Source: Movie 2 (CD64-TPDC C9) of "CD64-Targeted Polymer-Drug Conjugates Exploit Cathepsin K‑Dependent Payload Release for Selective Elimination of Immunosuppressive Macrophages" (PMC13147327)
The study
The authors make water-soluble HPMA polymers carrying a toxin on cathepsin-cleavable peptide linkers, with or without cp33, a peptide that binds the receptor CD64, and test them on human macrophages grown from donor blood monocytes.

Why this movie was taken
It is one of a pair comparing C8 (cp33 plus the toxin DM1 on a Gly-Phe-Leu-Gly linker) with C9 (same linker and toxin, no cp33), each at 1 nM on M2-like (IL-4-polarized) macrophages. This one is C9. Propidium iodide (red) marks dead cells; Apotracker Green (green) marks apoptotic cells. Single panel, 4× objective, images every 6 h; printed clock from 0:00:00 to 66:00:11 (h:min:s). Scale bar 1000 µm.

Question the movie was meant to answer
Do the numbers of apoptotic and dead cells change over time with this conjugate, and if so, when and by how much?

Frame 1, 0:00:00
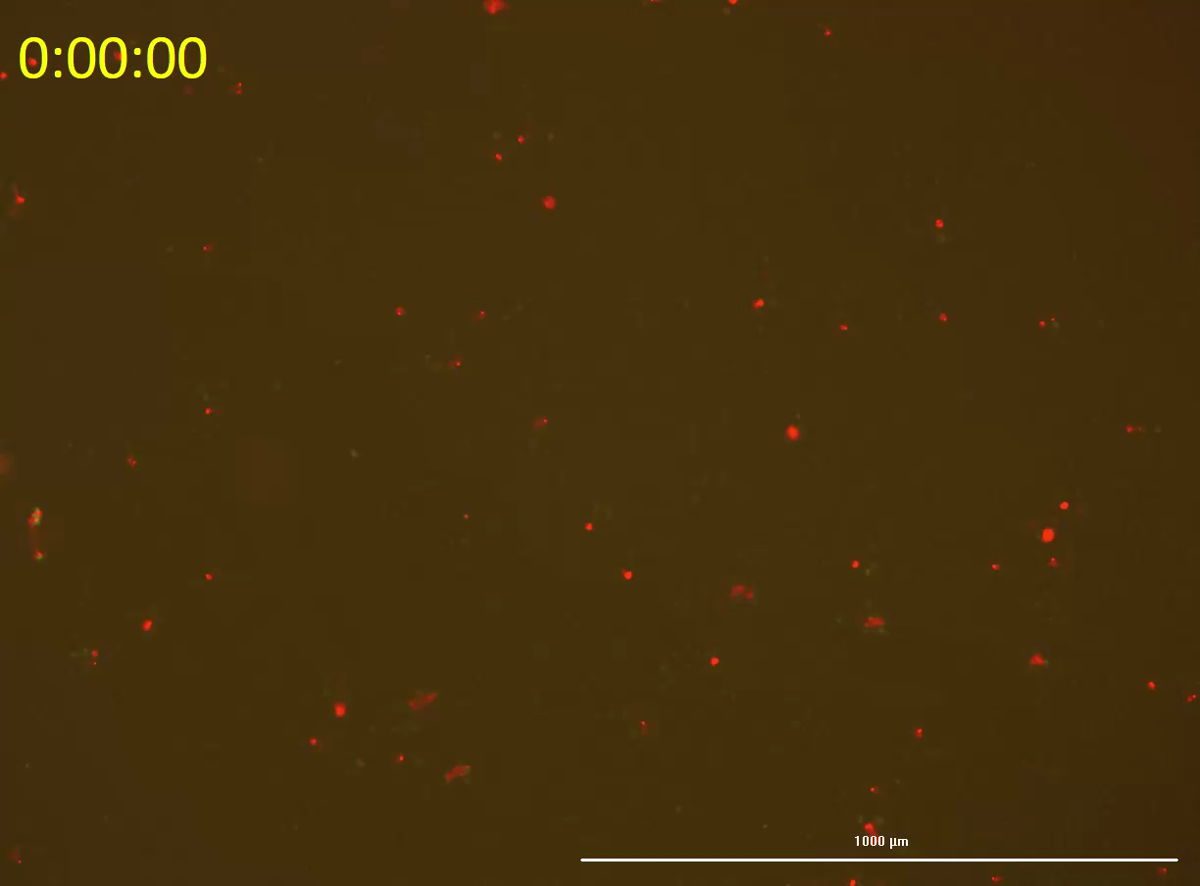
These are human monocyte-derived macrophages polarized with IL-4: adherent, largely non-dividing cells that continually take up fluid and digest its contents in cathepsin-rich lysosomes. C9 should exploit that route. Without cp33 it cannot dock on CD64, so the polymer probably enters by nonspecific endocytosis; lysosomal cathepsins can then cut the Gly-Phe-Leu-Gly linker and free DM1, which blocks microtubule assembly. In cells that rarely divide, any killing would probably come from failed transport and stress rather than mitotic arrest, and so might be slow. The movie asks whether 1 nM of this untargeted conjugate kills at all.

Apotracker binds phosphatidylserine exposed on apoptotic cells, while propidium iodide reaches nucleic acid only once the membrane leaks. Healthy macrophages take up neither, so the living population is essentially unseen here, and its size cannot be judged.

At the start, a few dozen scattered cells have already lost membrane integrity, most showing compact propidium iodide-stained nuclei and a few smeared remains. Apotracker is faint and sparse, clearest beside propidium iodide in one small cluster at the field's edge. This is probably background death from culture and handling, too early for lysosomal drug release, and it sets the baseline for later counts.

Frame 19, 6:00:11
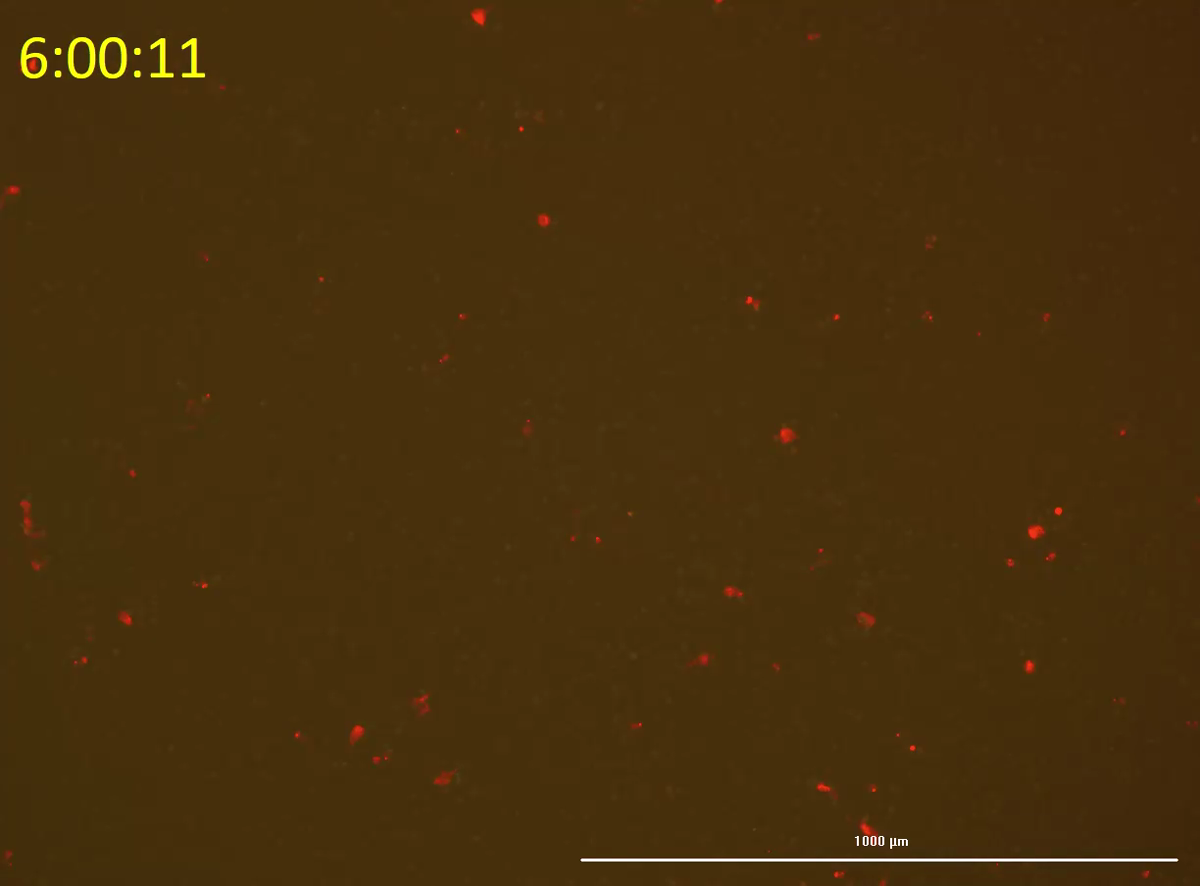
The macrophage population shows no clear toxic response in its first six hours with the conjugate. Propidium iodide still marks a few dozen scattered cells, about as many as at the start, and many are recognisably the same corpses. A few stained bodies appear in new places, including an elongated one near the lower edge, but others have faded or gone, so turnover or movement of existing dead cells explains this as well as new death does.

Several corpses have changed shape or become less compact, and one near the lower-left group has lengthened and shifted relative to its neighbours. Unseen living macrophages may be tugging at or engulfing them, since IL-4-polarized macrophages are known to clear dead cells well, but loose remains could also drift.

Apotracker has not risen; it has nearly vanished from the edge cluster, so no apoptotic wave precedes membrane leakage. Uptake, linker cleavage and microtubule damage may be under way, but neither dye would report them.

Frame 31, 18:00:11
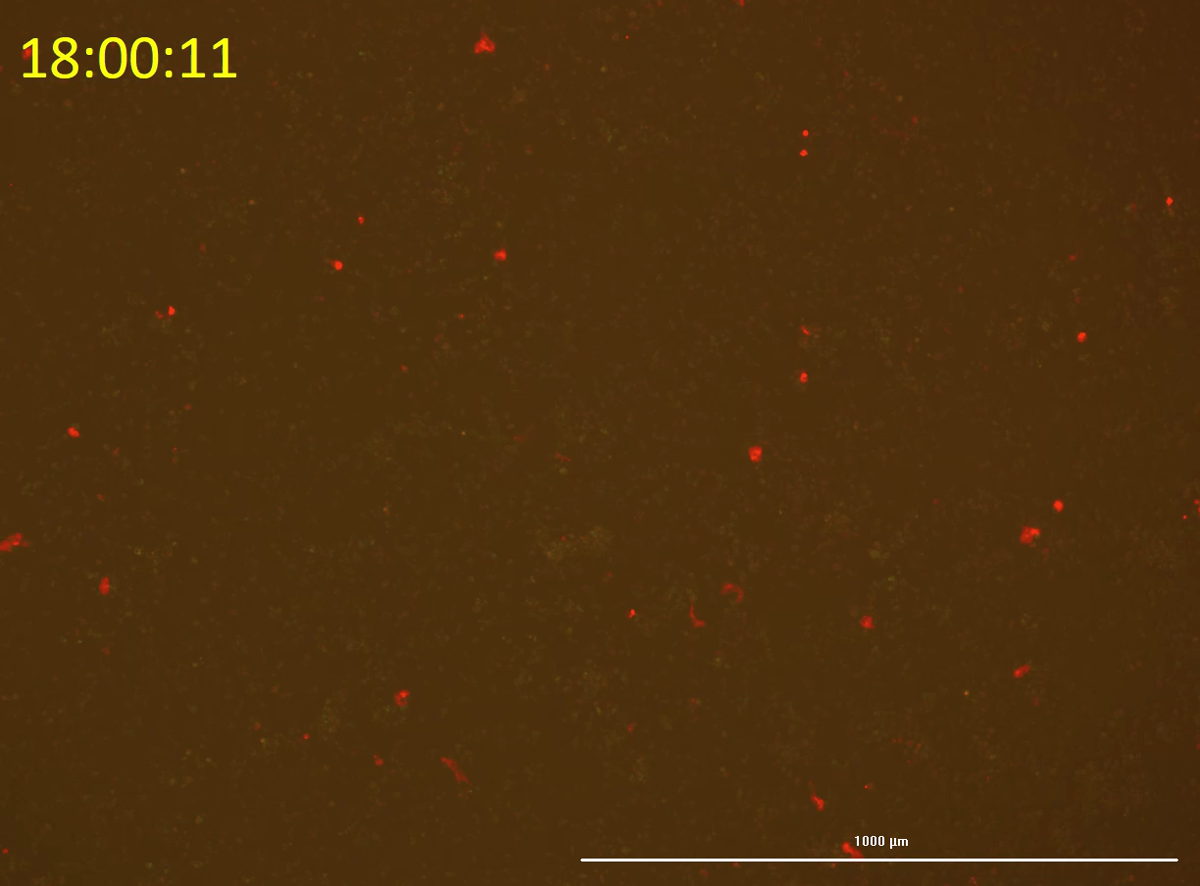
The macrophages still show no wave of killing at 18 hours. Propidium iodide marks about 40 bodies, against just over 50 at 6 hours, and most of that fall had happened by 12 hours. Clearance or fading of old corpses therefore outpaced new deaths at first; from 12 to 18 hours loss and gain were about equal, with compact new bodies, including a close pair in the upper field, replacing those that vanished.

Several long-lived corpses hold their places, but others have shifted or been drawn into thin, curved streaks. Pulling or engulfment by unseen living macrophages would fit, as would loosening of the exposed DNA. Fading could reflect digestion, detachment or nuclear breakdown.

Faint, grainy patches in the Apotracker channel, some as wide as a group of cells, begin to show by 12 hours and are clearer now, although compression smooths the first two images and may hide weaker ones. They may be weak phosphatidylserine exposure, autofluorescence or label taken up by living macrophages: with Apo-15, another phosphatidylserine-binding peptide, viable macrophages do not stain but probably gain signal by engulfing labelled cells (PMC7423924). Delayed DM1 stress remains possible but unproven.

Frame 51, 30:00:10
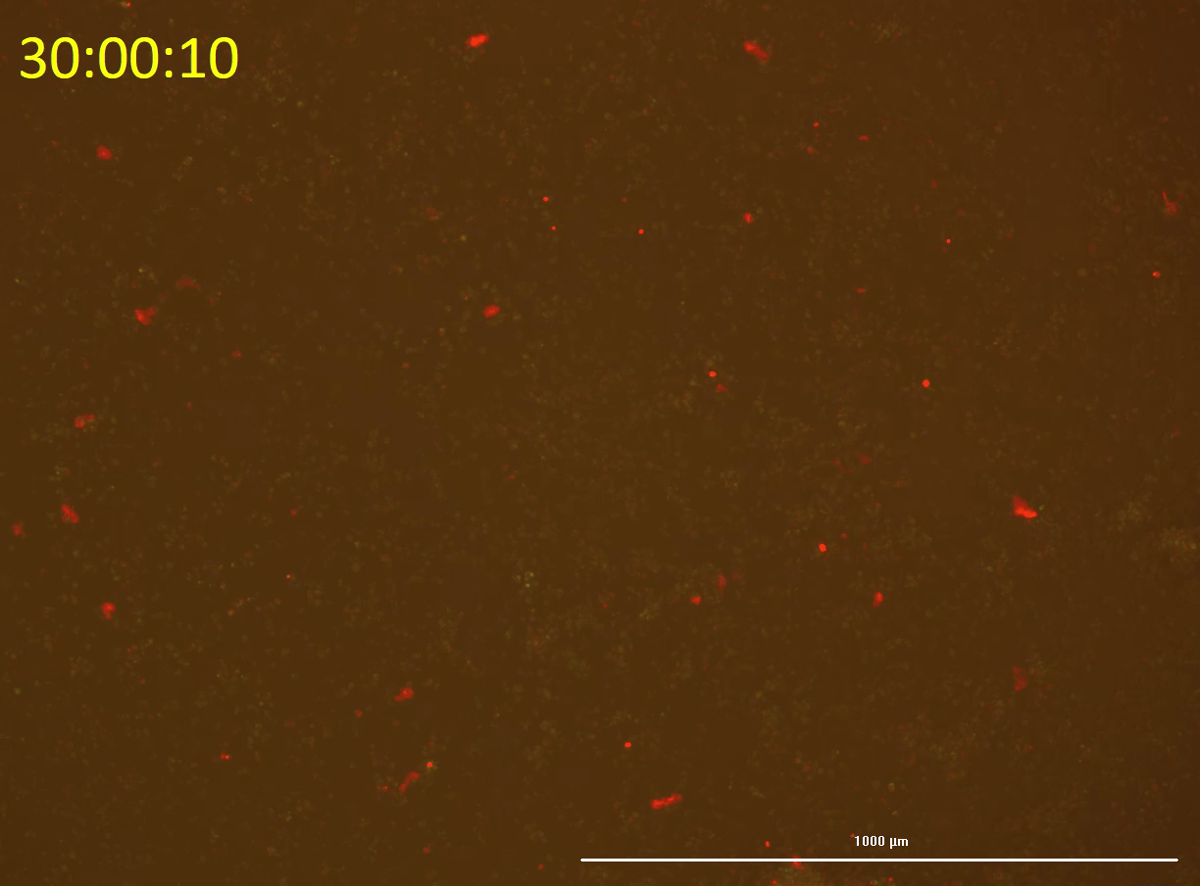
The macrophages still show no killing wave at 30 hours: propidium iodide marks a few dozen bodies, about as many as at 18 hours. Turnover continues beneath that steady count. A prominent corpse near the centre, still present at 24 hours, has gone, while several small, compact bodies have appeared in the right half and lower field. These could be newly leaky cells or detached corpses that have settled there.

The curved streaks broke up and faded, and the elongated corpse at lower right stretched by 24 hours, then dimmed. Two neighbouring corpses on the right now appear as one angular mass. Such reshaping fits living macrophages pulling and digesting remains, though passive drift and DNA loss could contribute.

The grainy Apotracker signal is somewhat more widespread, with one small speckled cluster near the centre, but remains weak. Because propidium iodide has not followed its rise since 12 hours, it more likely reflects dye uptake, autofluorescence or mild stress than committed apoptosis.

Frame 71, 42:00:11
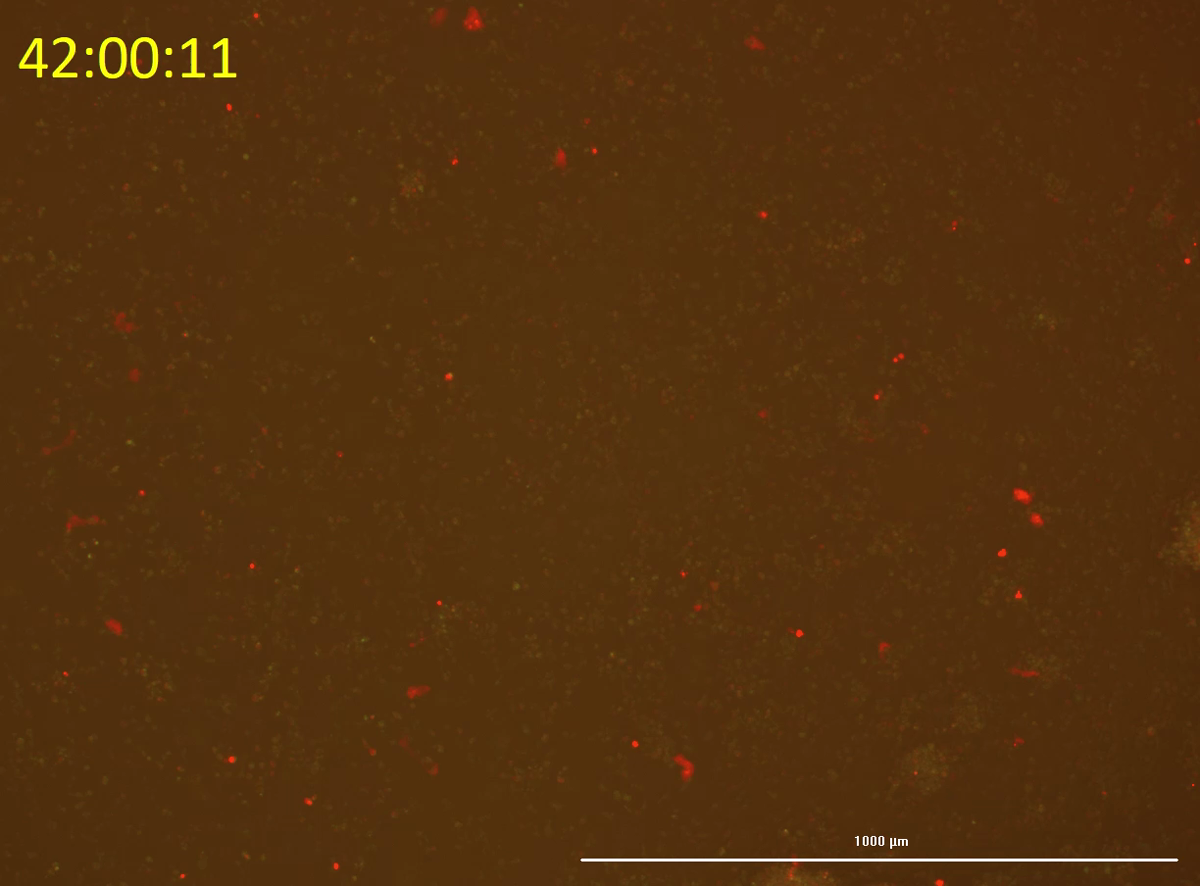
The macrophages still show no killing wave at 42 hours; propidium iodide marks about 45 bodies, close to the 30-hour count. Some corpses fade as compact ones appear, including two below the bright pair on the right, which could be new deaths or arrivals.

The angular mass there lengthened by 36 hours and then separated into two bodies, so the two corpses had not merged for good. Nearby, a dim corpse was drawn into a streak that later turned, while the elongated one near the lower edge swung upright and bent. These differing directions favour local pulling by living macrophages over a shared drift, though they are not proof.

The Apotracker signal now gathers into rounded, grainy patches, the largest 70–95 µm wide. Two lie at lower right from 36 hours; two others near the right edge at 36 hours have given way to one larger patch. With almost no propidium iodide inside, these are probably clustered macrophages with label uptake or autofluorescence; IL-4 induces macrophage fusion in vitro (PMC9035892), but early apoptosis also remains possible. Small, compact Apotracker specks have become more than twice as common since 36 hours, from about 12 to 29, without a matching rise in membrane leakage.

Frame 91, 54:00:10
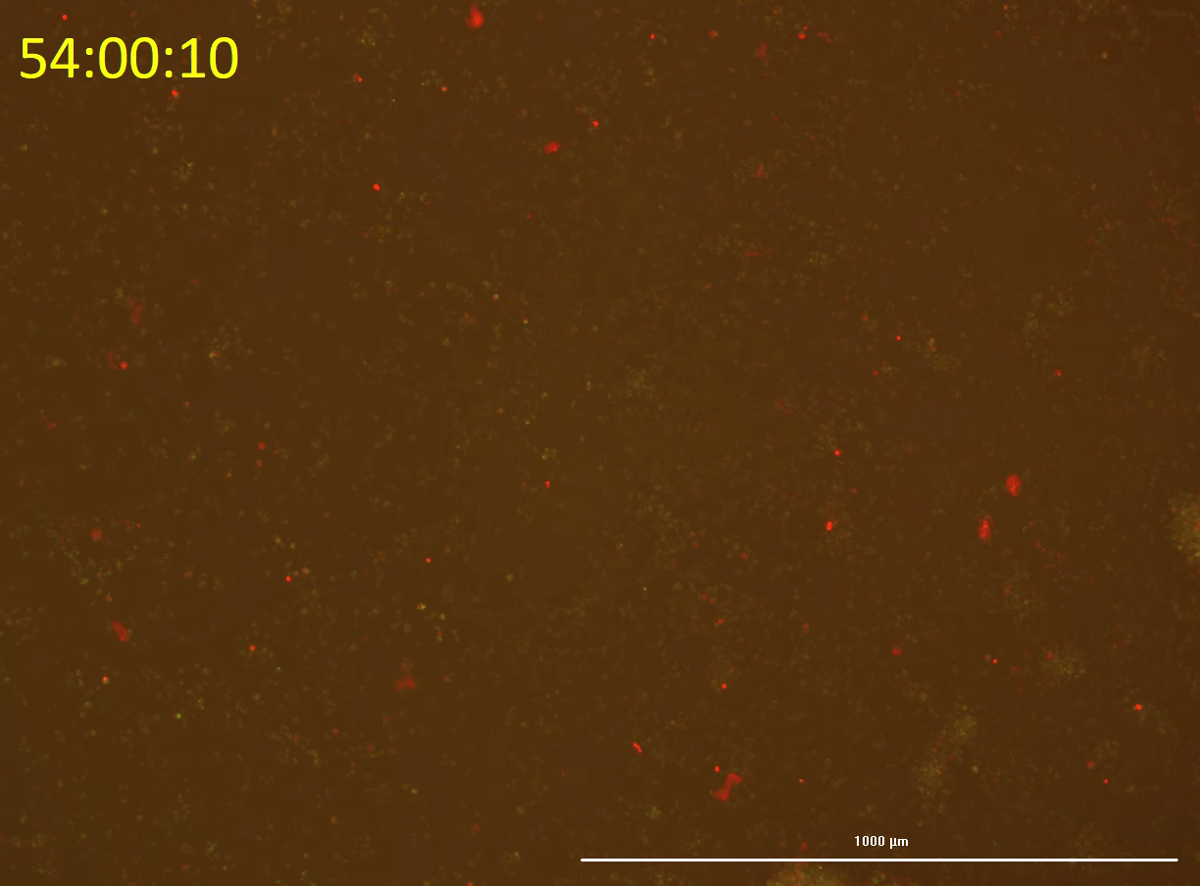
The macrophages still show no killing wave at 54 hours: propidium iodide marks about 40 bodies. What has changed is Apotracker. Bright, compact specks have roughly doubled since 42 hours, from about 29 to 60, with more on the left, and about half lie away from any propidium iodide. This could be a slow rise in apoptosis before membrane leakage, apoptotic debris, or label held inside living macrophages.

Turnover of corpses goes on, with compact ones appearing in new places as others vanish. The bright pair on the right came into contact by 48 hours while one compact body below it persisted; now two looser bodies lie there, but whether the pair separated again or the lower body is the former compact one cannot be told at six-hour intervals. The bent corpse near the lower edge shifted by several tens of micrometres and became angular. The streak beside one Apotracker patch spread into a dim smudge by 48 hours and has almost gone, which fits digestion by that cluster, though dispersal of DNA is possible.

At lower right, two neighbouring patches now touch end to end as a band, but they keep two distinct centres about 95 µm apart, so the macrophages have gathered without visibly fusing.

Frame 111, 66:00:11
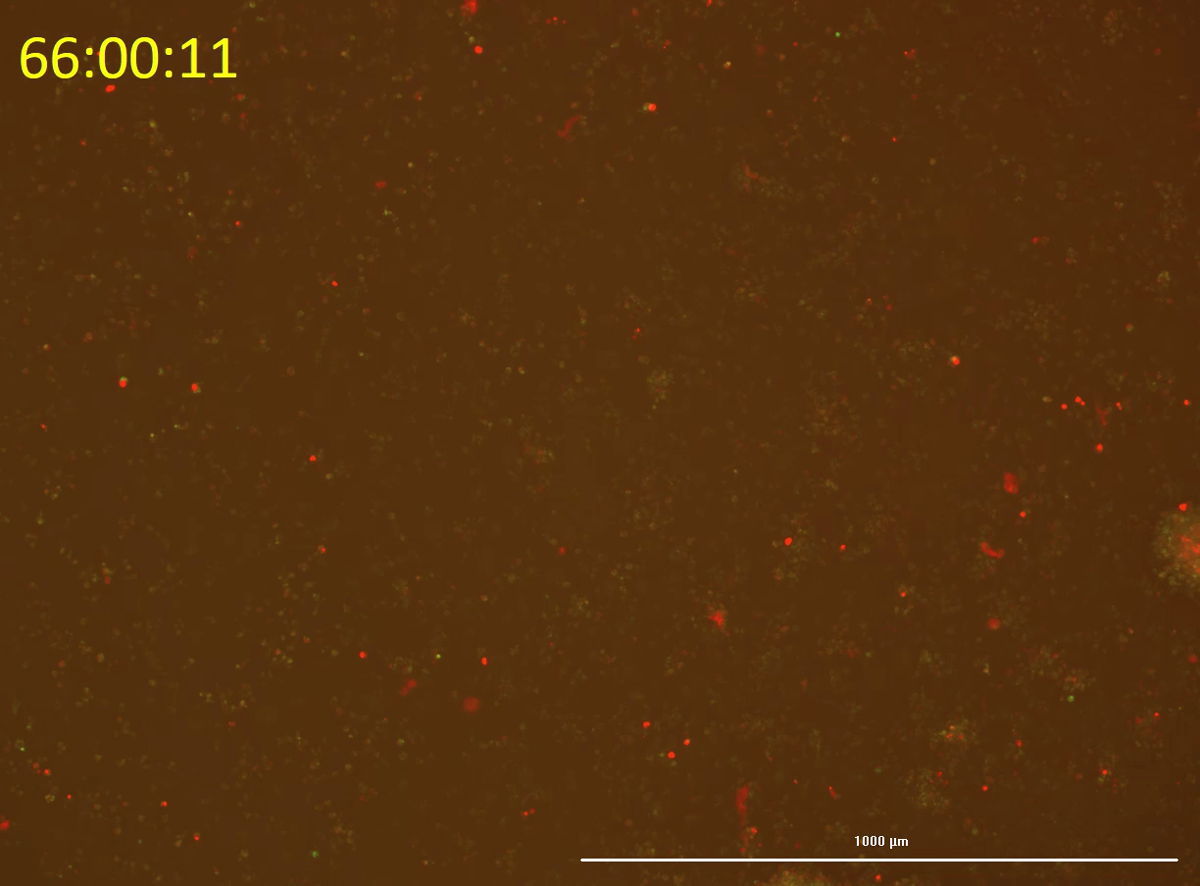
The macrophages now show the first modest rise in death: propidium iodide-stained bodies increase from about 40 at 54 hours to 57 at 60 and 70 at 66. The right half doubles, from about 23 to 45, while the left gains only a few. Many occupy new places, so turnover continues, but losses no longer balance gains.

Bright Apotracker specks also climb, from about 60 to 100. About one in five propidium iodide-stained bodies carries bright Apotracker beside or over it, including ones in the upper centre and at left, as expected of late apoptotic cells. Some forty specks have no clear propidium iodide, and may be earlier apoptotic cells, debris or engulfed label. The large cluster at the right edge brightens and, mostly after 60 hours, gains diffuse propidium iodide; its cells may be dying, or may have gathered corpses. The two lower-right patches have moved apart again, so their contact was brief, and the upper one now holds some propidium iodide too.

Slow linker cleavage and DM1 stress could explain this delay, but so could an ageing culture; without an untreated control, the cause stays open. The rise is scattered rather than a wave. Older corpses still bend and stretch, probably under pulling by living macrophages.

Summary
IL-4-polarized macrophages can take up C9, probably by nonspecific endocytosis because it lacks cp33; lysosomal cathepsins could then release DM1, which blocks microtubule assembly. HPMA polymers are known to enter cells by pinocytosis, and lysosomal enzymes release drug from peptide side-chains of this kind over about a day (PMC2002078). None of these steps is visible here. Propidium iodide reports membrane leakage and Apotracker exposed phosphatidylserine, so healthy cells stay largely unseen.

About 55 bodies were already dead at 0 h, probably from culture and handling. The number fell to about 40 by 12 h and stayed at roughly 40–50 to 54 h while individual corpses appeared, faded, bent, stretched and moved; living macrophages were probably pulling on and clearing them. Weak, grainy Apotracker patches appeared from about 12 h and gathered into rounded ones by 36–42 h, probably macrophage clusters. Small, bright Apotracker specks began a steady climb by 42 h, before propidium iodide rose. At 60–66 h dead bodies increased to about 70, and the cluster at the right edge gained diffuse propidium iodide. There was no synchronous killing.

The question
Yes, modestly and late. Propidium iodide-stained bodies number about 55 (0 h), 52 (6 h), 38–48 (12–54 h), 57 (60 h) and 70 (66 h); the right half doubles from 54 to 66 h. The final count is about a quarter above the start, and the brightest bodies only return to their starting number. Bright Apotracker specks rise earlier and more steadily: about 12 at 36 h, 29 at 42 h, 60 at 54 h and 100 at 66 h. Some of these may be debris or engulfed label rather than apoptotic cells. In the companion movie, taken to be C8 with cp33, stained bodies go from about 70 at 0 h to 120 at 12 h, 320 at 24 h, 840 at 48 h and 900 at 66 h, with over a thousand Apotracker specks by 36–42 h. The same dyes therefore report massive killing when it occurs, and C9 kills far less over the same 66 h. If the files are matched correctly, this supports cp33-dependent delivery, which neither movie shows directly. With one field each, no untreated cells and no total cell count, the late rise in C9 cannot be assigned to the conjugate.

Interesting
1. Corpses bend, stretch, separate and fade in differing directions, and about 12–39 bodies lie in new places at each 6 h image from 18 h on. Living macrophages are probably pulling on and digesting corpses, so dead-cell counts may underestimate cumulative death. Moderately confident. Labelling live macrophages, imaging every few minutes and blocking actin or phosphatidylserine recognition would test this against drift and DNA loss.

2. Two grainy Apotracker patches at lower right touch at 54 h but keep separate centres and move apart by 60 h, while two at the right edge give way to one by 42 h. Clustering of macrophages is fairly likely; fusion into giant cells, which IL-4 can induce (PMC9035892), is a guess and did not visibly occur at lower right. Similar patches appear in the C8 movie at 12 h, in greater number, as deaths begin there. With the related probe Apo-15, macrophages probably gained signal by engulfing labelled cells (PMC7423924), so the patches may mark feeding macrophages. Membrane and nuclear stains and dye-free wells would separate uptake, fusion and autofluorescence.

3. The right-edge cluster gains diffuse propidium iodide mainly between 60 and 66 h. Its cells may be dying together, perhaps after taking up more conjugate, or may have collected corpses. Low confidence. Confocal imaging with fluorescent polymer, a live-cell dye and a toxin-free polymer control would distinguish these.

